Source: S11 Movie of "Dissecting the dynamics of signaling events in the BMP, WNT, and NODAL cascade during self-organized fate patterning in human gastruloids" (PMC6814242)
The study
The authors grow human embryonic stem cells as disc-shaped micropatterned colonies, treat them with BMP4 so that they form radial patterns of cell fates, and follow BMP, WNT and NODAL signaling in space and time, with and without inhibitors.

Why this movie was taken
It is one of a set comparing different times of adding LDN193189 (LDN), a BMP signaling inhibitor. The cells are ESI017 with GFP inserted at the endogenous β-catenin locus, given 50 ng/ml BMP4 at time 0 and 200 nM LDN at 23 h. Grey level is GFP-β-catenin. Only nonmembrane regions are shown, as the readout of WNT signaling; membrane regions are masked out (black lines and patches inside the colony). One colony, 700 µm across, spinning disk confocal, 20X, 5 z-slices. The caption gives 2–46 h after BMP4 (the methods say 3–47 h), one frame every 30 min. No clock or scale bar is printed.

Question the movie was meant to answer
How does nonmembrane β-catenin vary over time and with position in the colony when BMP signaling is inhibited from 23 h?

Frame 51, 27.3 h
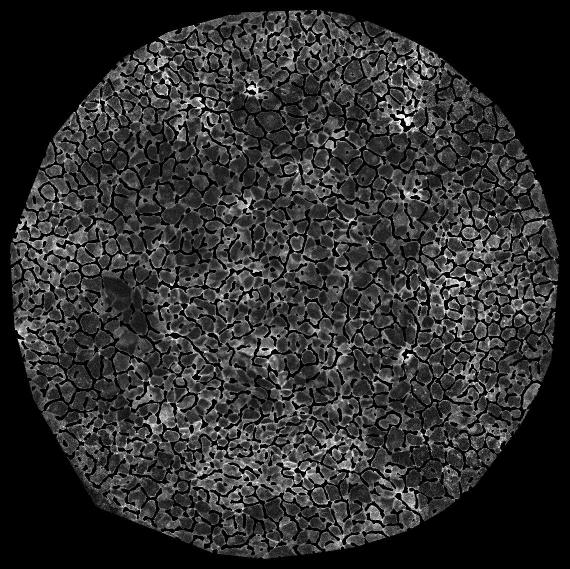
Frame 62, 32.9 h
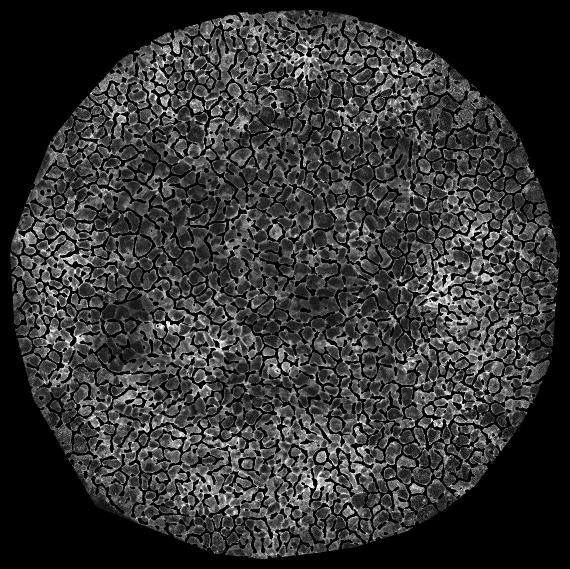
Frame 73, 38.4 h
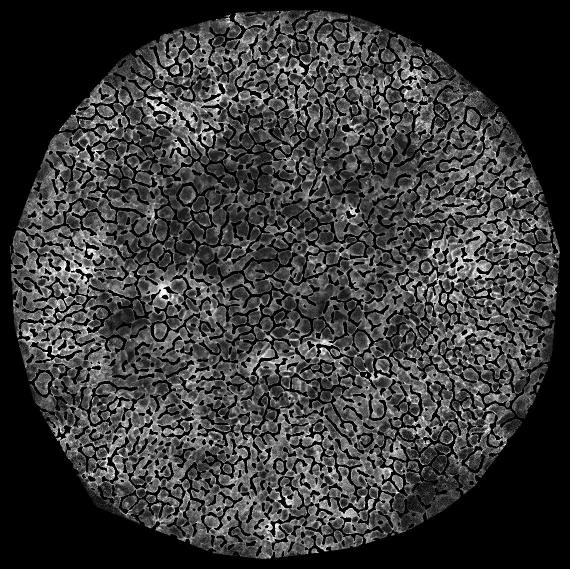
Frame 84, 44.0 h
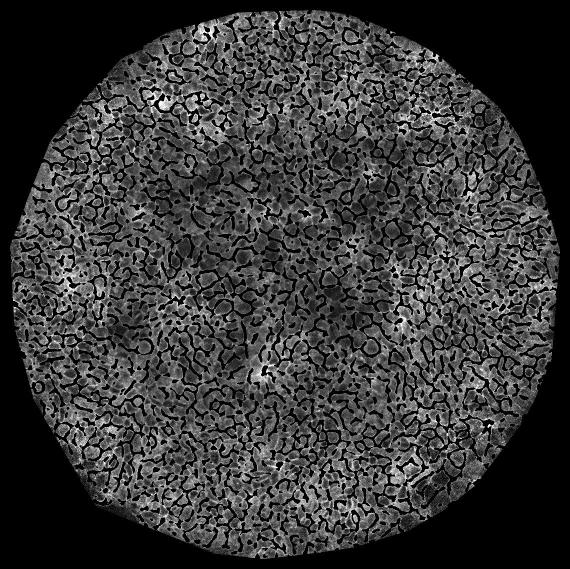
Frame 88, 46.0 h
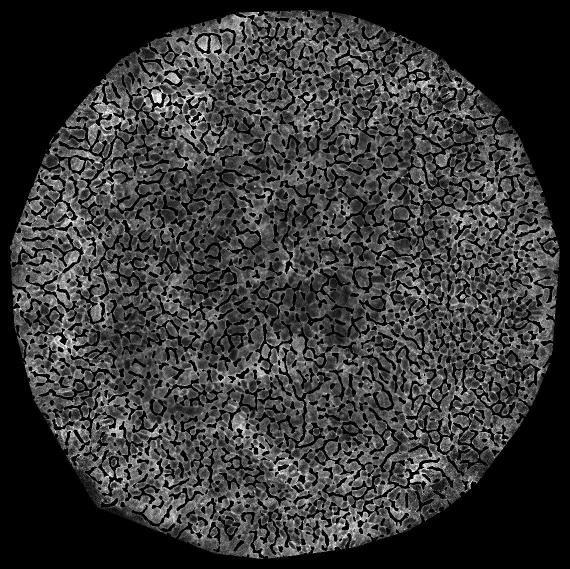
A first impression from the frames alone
A sharply bounded island of large, dim rim cells survives in a ring that is otherwise bright to the edge. Larger, dimmer cells occupy the recolonised area from about 26 h. By 34-36 h a compact patch with clear polygonal outlines lies directly against small bright cells, then narrows toward the rim but is still present at 46 h. According to the earlier notes, the colony without LDN ends with a whole rim of large, dim cells. This island may be a local version of that fate, formed despite LDN at 23 h. Cells at a free margin could have received more BMP before the drug, because BMP receptors in these epithelia are reported to be basolateral and more accessible at edges. That is the opposite of the idea in the notes that these cells missed early edge signals. They may also simply be flat cells that spread into free space, with delayed WNT activation.

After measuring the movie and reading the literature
A local island of large, low-WNT rim cells
In one colony whose BMP signaling was blocked at 23 hours, most of the rim became small cells bright for the WNT readout, but one patch about 100 micrometres long, in a part of the rim that was refilled late, turned dim from about 33 hours with larger cells, and had largely faded by 46 hours; why is untested.

No fate marker, SMAD readout, height or tracking is available for this island, so its cause is inferred. It is one island in one colony.

A BMP4-treated colony without inhibitor ends with a rim of large cells low in nonmembrane beta-catenin (2 of 2 movies). With BMP blocked at 23 h, brightness extends almost to the edge. The first reader noted an exception at the lower right, where the colony had retracted and refilled late.

The exception is real. At 35-38 h about 15 cells per frame, within about 70 um of the edge, have 0.54-0.60 of the signal of the remaining rim; 51 rotated copies of the mask give 81.1 +/- 6.5 grey (minimum 66) against 49. The mask was chosen for dimness, which favours this test. Cells are larger than the rest of the rim at all 16 sampled times, though narrowly at some. Outlines and masking are intact.

Two parts need correcting. The sharp island is not there from 26 h: the region brightens until about 32 h, then falls from 68 to 48 while the rim rises. And it largely fades: 0.81 at 45.5 h, with a 665-pixel remnant at frame 88.

Delayed WNT activation predicts a steady rise. Simple spreading explains the early large cells, and S9 shows gap-filling cells can be briefly large without BMP. But last-filled sectors with LDN from 0 h or 11 h end at 1.07 and 1.00 of rim brightness (2 of 2 colonies), so late filling alone is not enough. A local version of the BMP-dependent rim state fits best, at about even odds: at its clearest the cells match the undrugged rim in size, and both colonies blocked earlier end without such cells. In the source paper's fixed samples, rim CDX2 is graded from LDN at 20 h, sparse sectors at LDN 30 h are CDX2-positive, and the LDN 25 h colony has two sparse rim pockets. Against it: the LDN 20 h colony has no evident pocket, the island fades, and its cell area dips to 292-294 um2.

Why here remains open. Most of the same gap became bright, and filling order predicts brightness only weakly. BMP response is known to stay high at colony borders, but extra BMP at this margin was not measured.

I judge this an unremarked case of a published rule, that BMP duration sets rim fate in a graded way. What I did not find in print is one patch's rise, fall and fading.

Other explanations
1. Thin, flattened low-density cells without a different fate (about 30%). For: cells are already large at first arrival (394-457 um2 at 23.7-27.3 h); gap-filling cells in LDN@0h S9 are also briefly larger (area ratio 1.37 at frame 71) without BMP signaling, so early large size needs no BMP; contrast fades late. Against: signal had nearly caught up (0.88-0.90 at 28.8-31.8 h) before falling; last-filled sectors of S9 and S10 end at 1.07 and 1.00 of rim brightness (2 of 2 colonies; area ratios 1.03 and 1.18). S9 reached 0.92 about three frames after filling. Needs z-stacks or density counts.
2. Chance local variation in BMP exposure or density, unrelated to the gap (about 10% as a separate cause). Fill time against later rim brightness in S11: rho -0.39 (circular-shift p 0.08) and -0.26 (p 0.25), so the link is weak. The same negative trend appears in S12, S10 and S9 at frames 65-75 (rho -0.22, -0.45, -0.59; p 0.08-0.14), S9 and S10 being still partly unfilled.
3. Delayed WNT activation in late arrivals (about 5%): predicts a steady rise; the region rises and then falls.
4. Defocus, masking, display or empty substrate (below 3%).
5. Cells that missed early edge BMP (about 2-3%): S9 and S10, deprived earlier, do not end with large dim rim cells.

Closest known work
Nearest: PMC6814242 (source, opened in part): same cells and inhibitor; graded rim fate with LDN time, and sparse rim pockets visible in one LDN@25h image. What is left as new: the time course of one island (rise, fall, fading) and its position in a late-refilled sector.
PMC10874454 (opened in part): the time integral of BMP signaling determines amnion-like versus pluripotent fate, and colony edges keep high response. Same principle; no refilled gap or beta-catenin.
PMC7487786 (opened in part): fast irreversible commitment to BMP4-driven differentiation through GATA3; not a direct match, since here pSMAD1 is nearly lost under LDN and the island fades.
PMC8502258 (search abstract only): BMP-treated hESCs resemble amnion.
No paper on such an island was found in 5 searches.

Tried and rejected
Late filling alone as sufficient: rejected, since the last-filled sectors of S9 and S10 recover (2 of 2) and 120-130 degrees in S11 filled equally late without dimming. Delayed WNT activation: does not fit the fall after 32 h, with the caveat that the region is fixed and cells are untracked. Defocus or masking: membrane fraction nearly unchanged. A robust z-score over 10-degree sectors was weak: below -3 at only 3 of 9 sampled frames (68, 72, 80; -3.4 to -4.1). It also flags late sectors of S9 and S10, which include empty substrate and a hull corner outside the cells. Failed runs: a script error and flow tracking with no output, so no lineage claim.

